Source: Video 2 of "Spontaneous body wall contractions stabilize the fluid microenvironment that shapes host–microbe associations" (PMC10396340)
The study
The authors ask why the millimetre-scale freshwater polyp Hydra, while attached to the substratum, contracts its whole body every 10-30 min and re-extends. They combine video of body movement, flow measurements, mathematical modelling and bacterial profiling, and ask whether the contractions matter for the bacteria living on the animal's outer surface.

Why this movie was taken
To make the fluid next to the animal visible. A polyp (Hydra vulgaris strain AEP is the strain given for the study; no treatment is mentioned) sits in a clear acrylic container of Hydra medium. Fluorescein dye (green) was added near the head, the tentacle-bearing oral end, with a transfer pipette between contractions; it marks fluid, not cells or bacteria. Lit from the side by an LED and filmed from the front with a camcorder at 30 frames per second; dye contrast was enhanced afterwards. Single view, with text cards and on-screen text; a running clock (apparently h:min:s:frame) is printed at lower right. No scale bar is stated.

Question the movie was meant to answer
How does the fluid near the polyp's head behave relative to the animal during rest and during a contraction?

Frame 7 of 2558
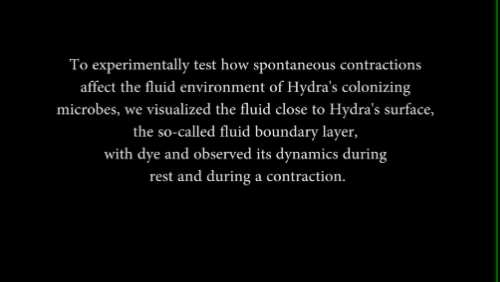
Hydra is a hollow tube two epithelial layers thick, anchored by a basal disc and bearing a mouth ringed by tentacles at the free end. From other work, its epithelial cells are also its muscle: ectodermal cells carry fibres running along the body, endodermal cells carry fibres running around it, and a jelly-like mesoglea lies between. A nerve net fires bursts that shorten the longitudinal fibres, pulling the head toward the foot within seconds. Re-extension is slower and uses the circular fibres and the fluid-filled gut cavity as a hydrostatic skeleton. Bacteria live in the glycocalyx coating the ectoderm, so they experience the water right at the animal's surface.

Viscosity makes that water cling to the body, and in still medium solutes cross it mainly by diffusion. Nutrients, wastes and host secretions could therefore form gradients there. The experiment asks whether a contraction carries this layer along with the animal or separates the two, with fluorescein marking the water near the head.

No animal or dye is visible yet: the opening card only states the aim, to compare the fluid boundary layer during rest and during a contraction. The polyp's state cannot be judged from this frame.

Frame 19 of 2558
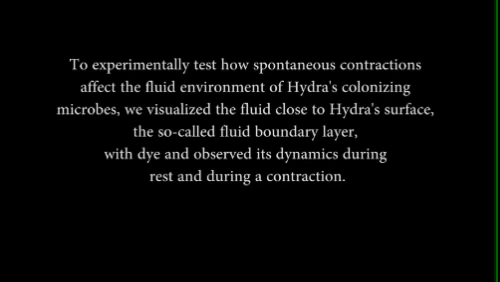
The polyp and the dyed water are still out of view: the same opening card is held through this interval, so nothing can be said yet about whether Hydra is resting or contracting, or about how the fluid at its surface behaves. The card's unchanged text is no evidence that the animal itself is still.

The comparison it announces does set what to look for once the animal appears. If the water near the head stays coupled to the ectoderm, the fluorescein should follow the head as the body shortens. If the contraction pulls the tissue out of that water faster than viscosity can drag it along, the dye should be left behind and undyed medium should replace it. Fluorescein reports only where the water goes, so any effect on the bacteria in the glycocalyx would remain an inference.

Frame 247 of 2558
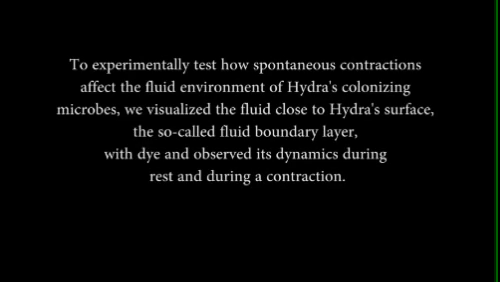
The polyp and its surrounding water have still not come into view. The same opening card is in place at this frame, dimmer at most as a matter of presentation, so this interval adds no evidence about muscle activity, body length or the fluid at Hydra's surface. These frames are title time rather than time in the animal's life, so they should not be counted toward the 10-30 min between contractions; the printed clock will have to supply the timing once the recording begins.

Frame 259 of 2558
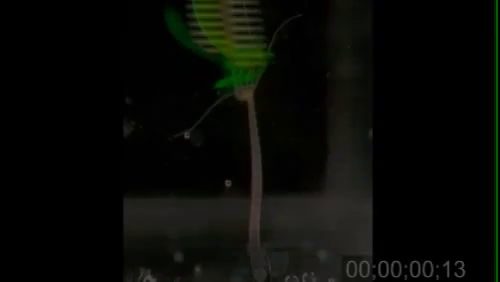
The polyp is now in view and extended between contractions: a long, slender column rises from its attached foot to a head with thin, outstretched tentacles. This posture suggests that the longitudinal ectodermal fibres are largely relaxed, with tone in the circular fibres and gut-fluid pressure probably holding the length. From 2 to 13 frames on the clock (about 0.4 s), the column keeps its length and the head stays nearly in place, so no contraction burst is evident; the brightening is only a fade-in.

Fluorescein is being placed around the mouth and tentacle bases while the pipette sweeps from beside the head to just above it. The dyed water shifts with the pipette while the animal barely moves, so this flow is imposed by the experimenter and says nothing yet about how the fluid clings to the ectoderm. That test starts once the pipette leaves and its stirring dies away. The lack of shortening also suggests that the touch and flow have not triggered a defensive contraction so far.

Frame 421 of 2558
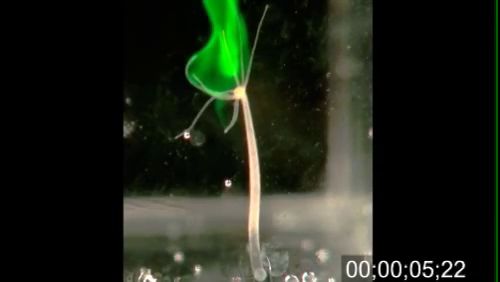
The polyp stays extended in its resting phase while its tentacles move independently of the column. With the pipette gone, the column keeps its length and the head shifts only slightly over about 5 s, so no whole-body contraction has begun. On the dyed side, one tentacle uncurls from beside the mouth and hangs down, while another bows outward; the opposite one swings more upright. Local contraction and relaxation of tentacle epitheliomuscular cells probably drives this, perhaps as recovery from the pipette, although leftover flow could also push such thin, flexible arms.

The fluorescein bulges outward within the bowing tentacle's arc, and a faint wisp extends down beside the lowered one, which fits viscosity coupling water to slowly moving tissue. Residual flow or sinking of slightly denser dye could contribute. The dye's fairly sharp edges suggest smooth flow with little mixing, as diffusion would spread fluorescein only tens of micrometres in this time. Dyed water therefore remains around the head at rest.

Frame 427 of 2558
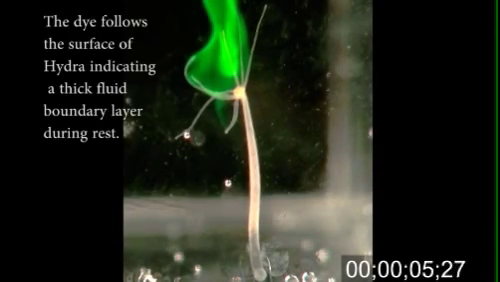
The polyp remains at rest: over about 0.2 s the column and head hold their position, and the bowed tentacle drifts outward only slightly, with the dyed water still filling its arc. This interval adds essentially no new behaviour. The new caption gives the authors' reading, that dye following Hydra's surface reveals a thick fluid boundary layer.

The physics makes that plausible. Viscosity spreads a moving surface's drag into water over roughly 1 mm in 1 s and 2 mm in 5 s, so slow tentacle movements can carry along a layer much thicker than the tentacle itself. Solutes diffuse far more slowly, so host secretions or bacterial products could linger there.

The support here is still partial. The pipette put the dye beside the tentacles, so closeness alone does not prove coupling, and the column's surface water is unmarked. The dye's extent is therefore not a measure of layer thickness.

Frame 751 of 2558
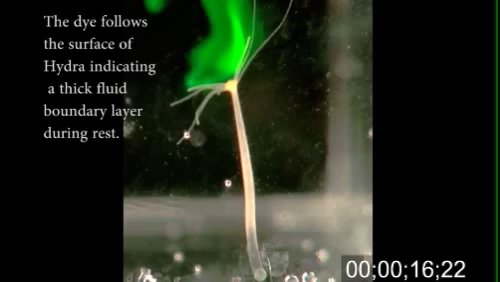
The polyp is still in its resting phase and is slowly extending: over about 11 s the foot-to-head distance grows by about 4% while the column leans slightly toward the dyed side, the opposite of a whole-body contraction. Relaxing longitudinal fibres or rising circular tone could produce this, though a lean coming round into the image plane would look similar. The tentacles remain active on their own. The bowed tentacle holds its arc until about 13 s on the clock, then curls at its tip and shortens to a stub within a few seconds, probably because its longitudinal ectodermal fibres fire locally. A lowered tentacle swings away from the column, and an upright one spreads outward.

While the bowed tentacle is nearly still, dyed water keeps its shape against it, which fits slow flow near resting tissue. When it withdraws, the dye keeps its lower margin along the stub, but its outer part stays where the arc had been and its edge becomes irregular. Coupling therefore looks incomplete once tissue moves faster, although residual flow could contribute. The wisp below the head also fades, probably by drift and dilution. Most dye still surrounds the mouth side of the head.

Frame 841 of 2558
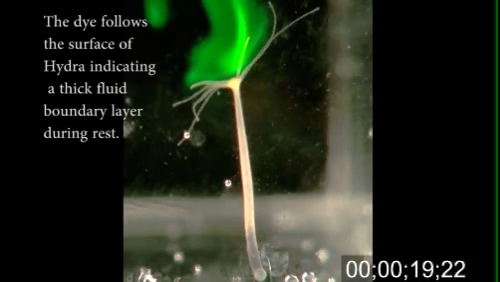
The polyp is still resting: over 3 s the column keeps its full length, and the head only drifts slightly back from its earlier lean, so no contraction burst has reached the body wall. Activity stays in the tentacles. The two long upright ones bend steadily outward, away from most of the dye, until their tips come into view, while the hanging ones spread a little apart. This is probably uneven tone in their epitheliomuscular cells. The withdrawn tentacle stays a stub, so its contraction has not yet been reversed.

The dyed water hardly changes around the nearly still head. It keeps its lower margin along the stub, and its fainter edge shifts outward with the bowing upright tentacle, as expected if viscosity couples water to slowly moving tissue. A shared drift could also move both. This slow case supports the resting-layer reading more than the faster withdrawal did, but the column's own surface water remains unmarked.

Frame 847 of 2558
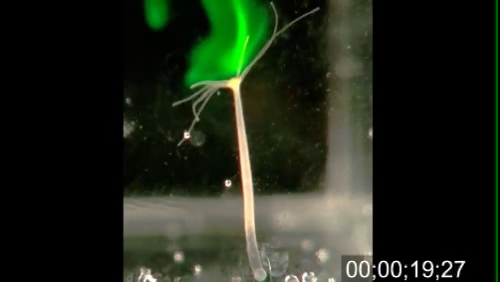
The polyp stays in its resting phase: over about 0.2 s on the clock, the column keeps its length and the head, tentacle stub and outspread tentacles hold their positions, so no contraction burst has reached the body wall. The dyed water around the mouth also keeps its outline. Only the caption has gone, which is no event in the animal.

This serves as the extended, pre-contraction reference: dyed water lies against the mouth side of the head and the upright tentacles, with the column's length at its resting value. A separate patch of fluorescein sits well away from any visible tissue. It looks fixed over this instant, but over the preceding seconds it sank into view from above, so the medium is not fully still; slightly dense dye or slow circulation could move it. Resting dye near the head therefore reflects both coupling to the ectoderm and this background motion; a fast movement of the head would be the stronger test.

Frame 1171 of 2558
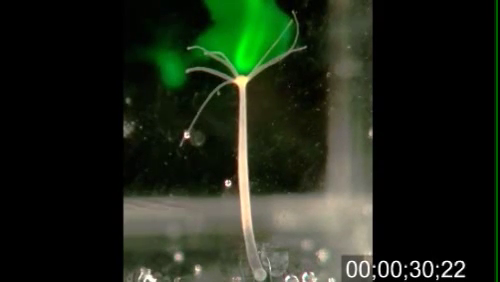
The polyp stays in its resting phase: over about 11 s the column keeps its full length and straightens slightly toward vertical, so still no body contraction. The largest movement is in one tentacle, which lifts from the lowered group, swings up through the dyed region beside the mouth and joins the upright arms on the opposite side within about 4 s. Others repose separately: arms on the side it left lift and spread, and one arm within the dye folds and shortens, then reaches outward. Separate bursts in tentacle epitheliomuscular cells probably drive this, since one hanging arm barely moves.

The dyed water does not travel as a block with the sweeping tentacle, whose passage leaves the nearby dye lobe in place. Afterward, the outer dye moves off the lower tentacles and spreads among the upright arms on the other side, in the sweep's direction, so weak drag is possible. The detached patch sinks most of the way to the tentacles' level. Dye stays attached at the mouth as the head drifts, which favours viscous coupling at rest, although sinking dye could also settle there.

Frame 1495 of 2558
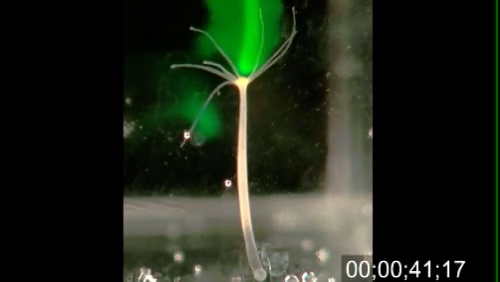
The polyp remains in its resting phase: for another 11 s the column keeps its length and the head barely moves, so no contraction burst has reached the body wall. Individual tentacles still move. On one side an arm lifts from level to oblique while a shorter one rises and later lowers; on the other, an outstretched arm swings upright and a thin arm comes to stand within the dye. The hanging arm stays put, which again suggests local tentacle control.

The detached dye sinks steadily by about a quarter of the column length and drifts toward the column, crossing the hanging arm's line without obvious deflection, perhaps at a different depth. Dye at the mouth stays attached, tapering to the head, while its outer part withdraws from the spread arms and narrows. Since free dye sinks, this retention fits viscous drag from the head and tentacle crown, although dye arriving from above could also replenish it.

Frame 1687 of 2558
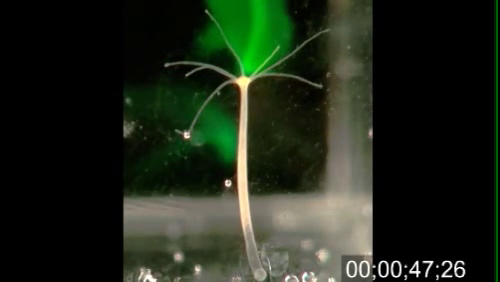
The polyp is still in its resting phase: over about 6 s the column keeps its length and the head barely shifts, so the body wall has not fired a contraction burst. The tentacle crown keeps rearranging in separate steps. On one side, two arms that lay together part within about 3 s, one dropping to a drooping, near-horizontal pose; another arm within the dye looks shorter, by contraction or by turning toward the camera. The hanging arm flips its tip from pointing down to up and outward while its base stays put, so muscle tone probably varies even along a single tentacle.

Dyed water stays tapered onto the mouth despite these movements, again fitting slow, viscous flow at rest. The detached dye sinks further, by roughly an eighth of the column's length, and its edge reaches the column. It may now mark water beside the body wall, but a single view cannot exclude its passing in front or behind.

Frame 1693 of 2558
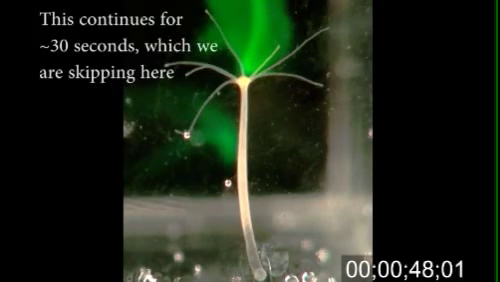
The polyp is still at rest: over about 0.2 s on the clock its column, head and tentacles hold their pose, and the dyed water stays tapered onto the mouth. No contraction burst has shortened the body wall since the animal came into view. The new caption says this state continues for about 30 s that will be cut, so that stretch of rest is the authors' report rather than something we can watch.

The gap matters for reading what follows. In 30 s, diffusion should spread fluorescein by only about 0.2 mm, so it would blur the dye's edges but not relocate it. Sinking could do more: at its recent pace, the detached dye could fall by over half the column's length. Tentacles may also be reposed. Differences across the cut therefore cannot be credited to a contraction; the fair comparison begins with the first frames after it.

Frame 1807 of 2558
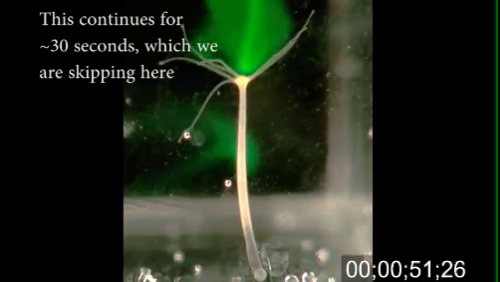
The polyp is still at rest: over nearly 4 s of unbroken clock time the column keeps its length and the head barely moves, so the announced cut has not yet come. The tentacles keep moving. The drooping arm lifts steadily until it lies along the oblique one, an arm on the other side bends outward, and the hanging arm's tip swings back down, undoing its earlier flip. This probably reflects shifting local muscle tone, not a body-wall burst.

Dyed water stays tapered onto the mouth. The outward-bending arm leaves its margin without visibly drawing dye along, so this thin arm either carries little water or lies at another depth.

The detached dye keeps drifting and emerges beyond the column, which shows no obvious tint, so it probably passes behind. That weakens my suggestion that it marks water at the body wall; retention at the head remains the better evidence for a resting layer.

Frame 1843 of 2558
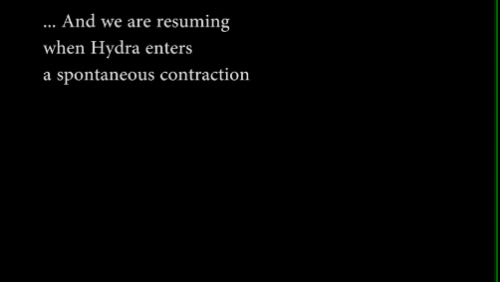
The polyp is still at rest when this stretch of recording ends: until the picture fades at about 52.5 s on the clock, the column keeps its full length, the head stays in place and dyed water remains tapered onto the mouth. The darkening is an edit, so the last live state is an extended animal with no body-wall burst.

The new card says recording resumes as Hydra enters a spontaneous contraction, which has not yet been seen. "Spontaneous" implies an internal trigger. From other work, nerve-net pacemakers near the head and foot fire repeated bursts that coordinate the epitheliomuscular cells. With the pipette gone for most of a minute, plus about 30 s of skipped rest, a delayed response to dye delivery seems less likely, though it cannot be excluded.

The onset may fall within the cut, so the first resumed frame need not show the fully extended length.

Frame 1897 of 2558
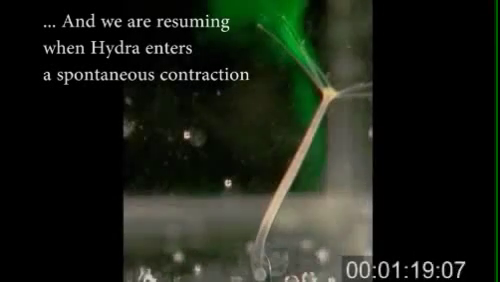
The polyp has resumed in an extended state, so the contraction announced by the caption has not visibly begun. After roughly 26 s of skipped clock time, the column is still long and slender, and over the roughly half second or less shown its length and head position hold steady; the brightening is a fade-in. The contraction can therefore still be followed from an extended baseline, contrary to my concern that its onset might be lost in the cut.

Across the gap, the column has come to lean. Several tentacles now lie in a straight bundle within the dyed water, while others reach out on the opposite side. Uneven longitudinal muscle tone probably produced the lean, unseen.

Fluorescein surrounds the bundled tentacles, and a fainter curtain descends below the head and crosses the column's line undeflected. That curtain probably lies behind the animal, left by sinking dye, so the dye among the tentacles near the mouth is the better marker to follow when the head moves.

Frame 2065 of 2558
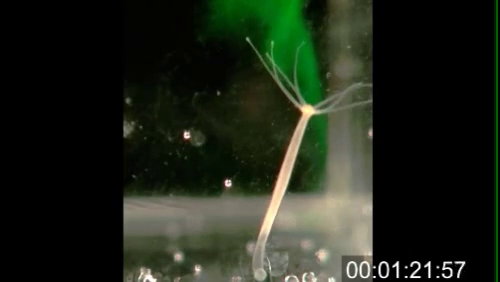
The polyp now starts to contract. After holding its length for about 1 s, the column shortens steadily over the next 2 s, losing roughly an eighth of its length and becoming slightly stouter as the foot stays put. Nerve-net bursts probably shorten the longitudinal ectodermal fibres, while near-constant body volume widens the tube. The column also becomes more upright, which suggests uneven pull around its circumference. The tentacles keep their length but are carried with the head, and their bundle splays apart; local tone or drag from the water could cause this.

The dye largely keeps its place while the head moves down and sideways across its line. Dyed water that lay on one side of the column now lies on the other, and the outer tentacles leave the dye's margin. This suggests that much of the dyed water is not carried by the animal, although some still lies close to the mouth. A single view cannot show whether the head cuts through it or passes in front, so a thin clinging layer remains possible.

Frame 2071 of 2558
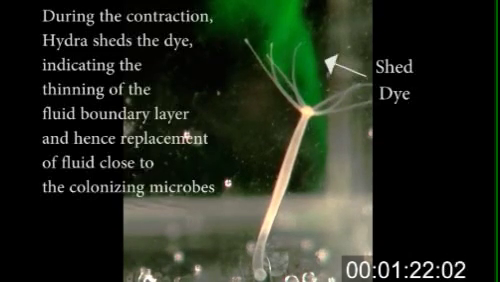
The contraction is still under way. In well under half a second the head and the tentacle tips all move slightly toward the foot, a shift of about 1% of the column's length and in line with the earlier steady shortening. The dyed water shows no matching descent. The longitudinal ectodermal fibres are probably still active, pulling the crown down with the body.

The new caption says Hydra sheds the dye, its boundary layer thins, and fluid near the microbes is replaced. The physics supports thinning: viscosity has only a second or two to spread the body's drag outward, so a fast pull should carry roughly a millimetre or so of water, less than slow movement does. Dye left in place as the head descends fits this. Replacement is less directly shown, because dye still lies beside the mouth in this view, perhaps at another depth, and the bacteria are unmarked, so their exposure to new water remains an inference.

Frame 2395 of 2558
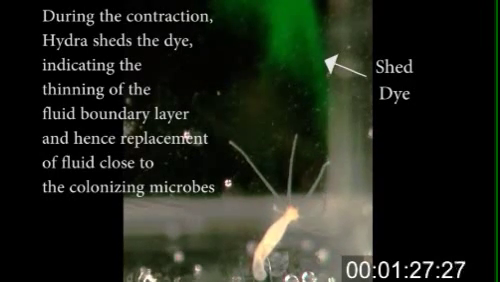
The contraction now runs to a compact state: over about 5.4 s the column loses roughly 55% of the length it had at the start of this interval. It comes in two pulls. The first continues at about 7% of resting length per second until about 1:24 on the clock. Shortening then slows almost to a halt while the head sways sideways, and from about 1:25.5 a second pull runs at about 20% per second, nearly three times faster. Separate bursts from the nerve net onto the longitudinal ectodermal fibres are a likely cause. The column grows about a third wider, in the direction expected of a near-constant volume. Several tentacles shorten or drop from view, while three stay long and trail up toward where the head had been; drag from water that lags behind probably helps hold them there.

The main body of dye stays near its original height. A rounded undyed gap opens above the crown and widens as the head descends. Most of the dye signal close to the head is already gone before the second pull, and almost none remains at the end, so the slower pull was enough to separate the mouth from the dyed water. The lower curtain also fades, perhaps displaced by water moving around the animal. A thin or faint clinging film could still escape detection.

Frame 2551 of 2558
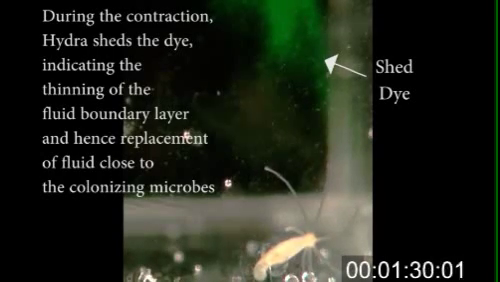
The contraction now runs down: the head drops fastest in the first second, then nearly stops descending. The column shortens by a further sixth or so until about 1:29 on the clock, while it leans further over on its fixed foot, so bending accounts for much of the head's descent. Residual, uneven longitudinal muscle tone could produce this lean, with a softened body also sagging. In the last second or so the column appears about a tenth longer again, without narrowing, as the head swings sideways. This is more likely the leaning body turning into the image plane than a true start of re-extension, but one view cannot decide.

Several tentacles hang below the head while others still point up, and one bows over as its tip lifts slightly late on. Since they stay raised after the head slows, active tone or stiffness probably contributes more than the drag I emphasised earlier.

The fluorescein remains high above, its lower fringe fading, and none visibly follows the mouth. The head therefore ends in largely undyed water, supporting shedding of the fluid around it. One contraction, without labelled bacteria, cannot show how this affects the microbes or how long the renewal lasts.

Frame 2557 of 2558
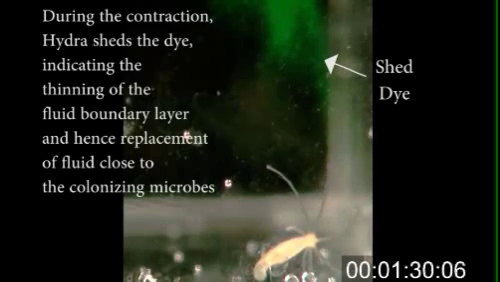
The polyp ends the recording contracted: over these last 5 counts of a clock that now runs at 60 per second (under 0.1 s) the column keeps its shortened, leaning shape and the head essentially holds its position, so neither further shortening nor clear re-extension can be judged. The bowed tentacle continues its slight movement, its tip lifting a little further. Local muscle tone or elastic recoil probably drives this, though residual flow could also contribute.

The fluorescein stays far above the mouth, and no dye visibly flows back toward it. Across the movie, dyed water stayed near the head through tens of seconds of rest but separated from it within the several-second contraction, which supports a thick, slowly exchanged layer at rest and fluid replacement during fast movement. A thin clinging film remains possible, and the movie ends before showing whether re-extension would bring the head back into the old water or how the bacteria respond.

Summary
Hydra holds its head in the water on a slender, foot-anchored column. From other work, longitudinal ectodermal fibres shorten this column when the nerve net fires (PMC7452734). From 0 to about 52 s on the clock, the polyp stayed extended, lengthening by about 6% in the first half-minute, while individual tentacles bent, folded, withdrew or swung across the head. After the pipette left, fluorescein-marked water remained tapered onto the mouth while detached dye sank, which fits viscosity holding water around slowly moving tissue. About 26 s were then cut.

At 1:19 the polyp was leaning but exactly as long as before the cut. Shortening began near 1:20 at about 7% of resting length per second, almost paused between 1:24 and 1:25.5, then resumed at about 20% per second and was nearly over by 1:29. The column ended at roughly a third of its length, stouter and bent over its fixed foot. The main dye stayed where the head had been, and an undyed gap opened as the crown descended. Most dye close to the head was lost during the first, slower pull. Clear re-extension was not filmed.

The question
The movie answers it partly: convincingly for the contraction, less so for rest. At rest, dyed water stayed by the head for tens of seconds (frames 427, 1495), as expected of a thick, slowly exchanged layer. The pipette placed it there, though, and dye kept arriving from above, so its extent does not measure layer thickness. During contraction, the head left most dyed water behind (frames 2065 to 2395) and ended in largely undyed medium (frames 2551, 2557), so the nearby fluid was shed and replaced. The paper's particle-tracking movie (Video 3) gives the thickness the dye cannot: about 3 to 6 mm at rest and 1 to 2 mm during contraction. A contracting polyp therefore still drags a thinner layer, and a film at glycocalyx scale could remain unseen here. This is one contraction in one view, with bacteria unmarked.

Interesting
1. The contraction came in two pulls separated by a near-pause of about 1 s with a sideways sway, the second nearly three times faster. Separate nerve-net bursts may drive them. The change in speed is clear, its cause a guess. Calcium imaging of neurons and epitheliomuscular cells alongside length tracking would test it.

2. Tentacles seemed to have separate motor control: one withdrew to a stub and another swung across the head at rest, while several stayed long as the body contracted. Their water may therefore renew on a different schedule from the column's. The behaviour is clear, its control and consequence uncertain. Calcium imaging with particle tracking around single tentacles would help.

3. Most dye near the head was gone before the fast pull, so a full-speed collapse may not be needed to shed water. Across the cut, by contrast, the head moved sideways by nearly half a column length, yet dye still surrounded bundled tentacles. The paper's Video 1 describes resting Hydra as slowly revolving about the foot, and such slow movement may carry water along. Confidence is low, because that move was unseen and dye at other depths overlaps the head. Uncut two-view filming with neutrally buoyant tracers, comparing movements of different speed, could find where shedding begins.

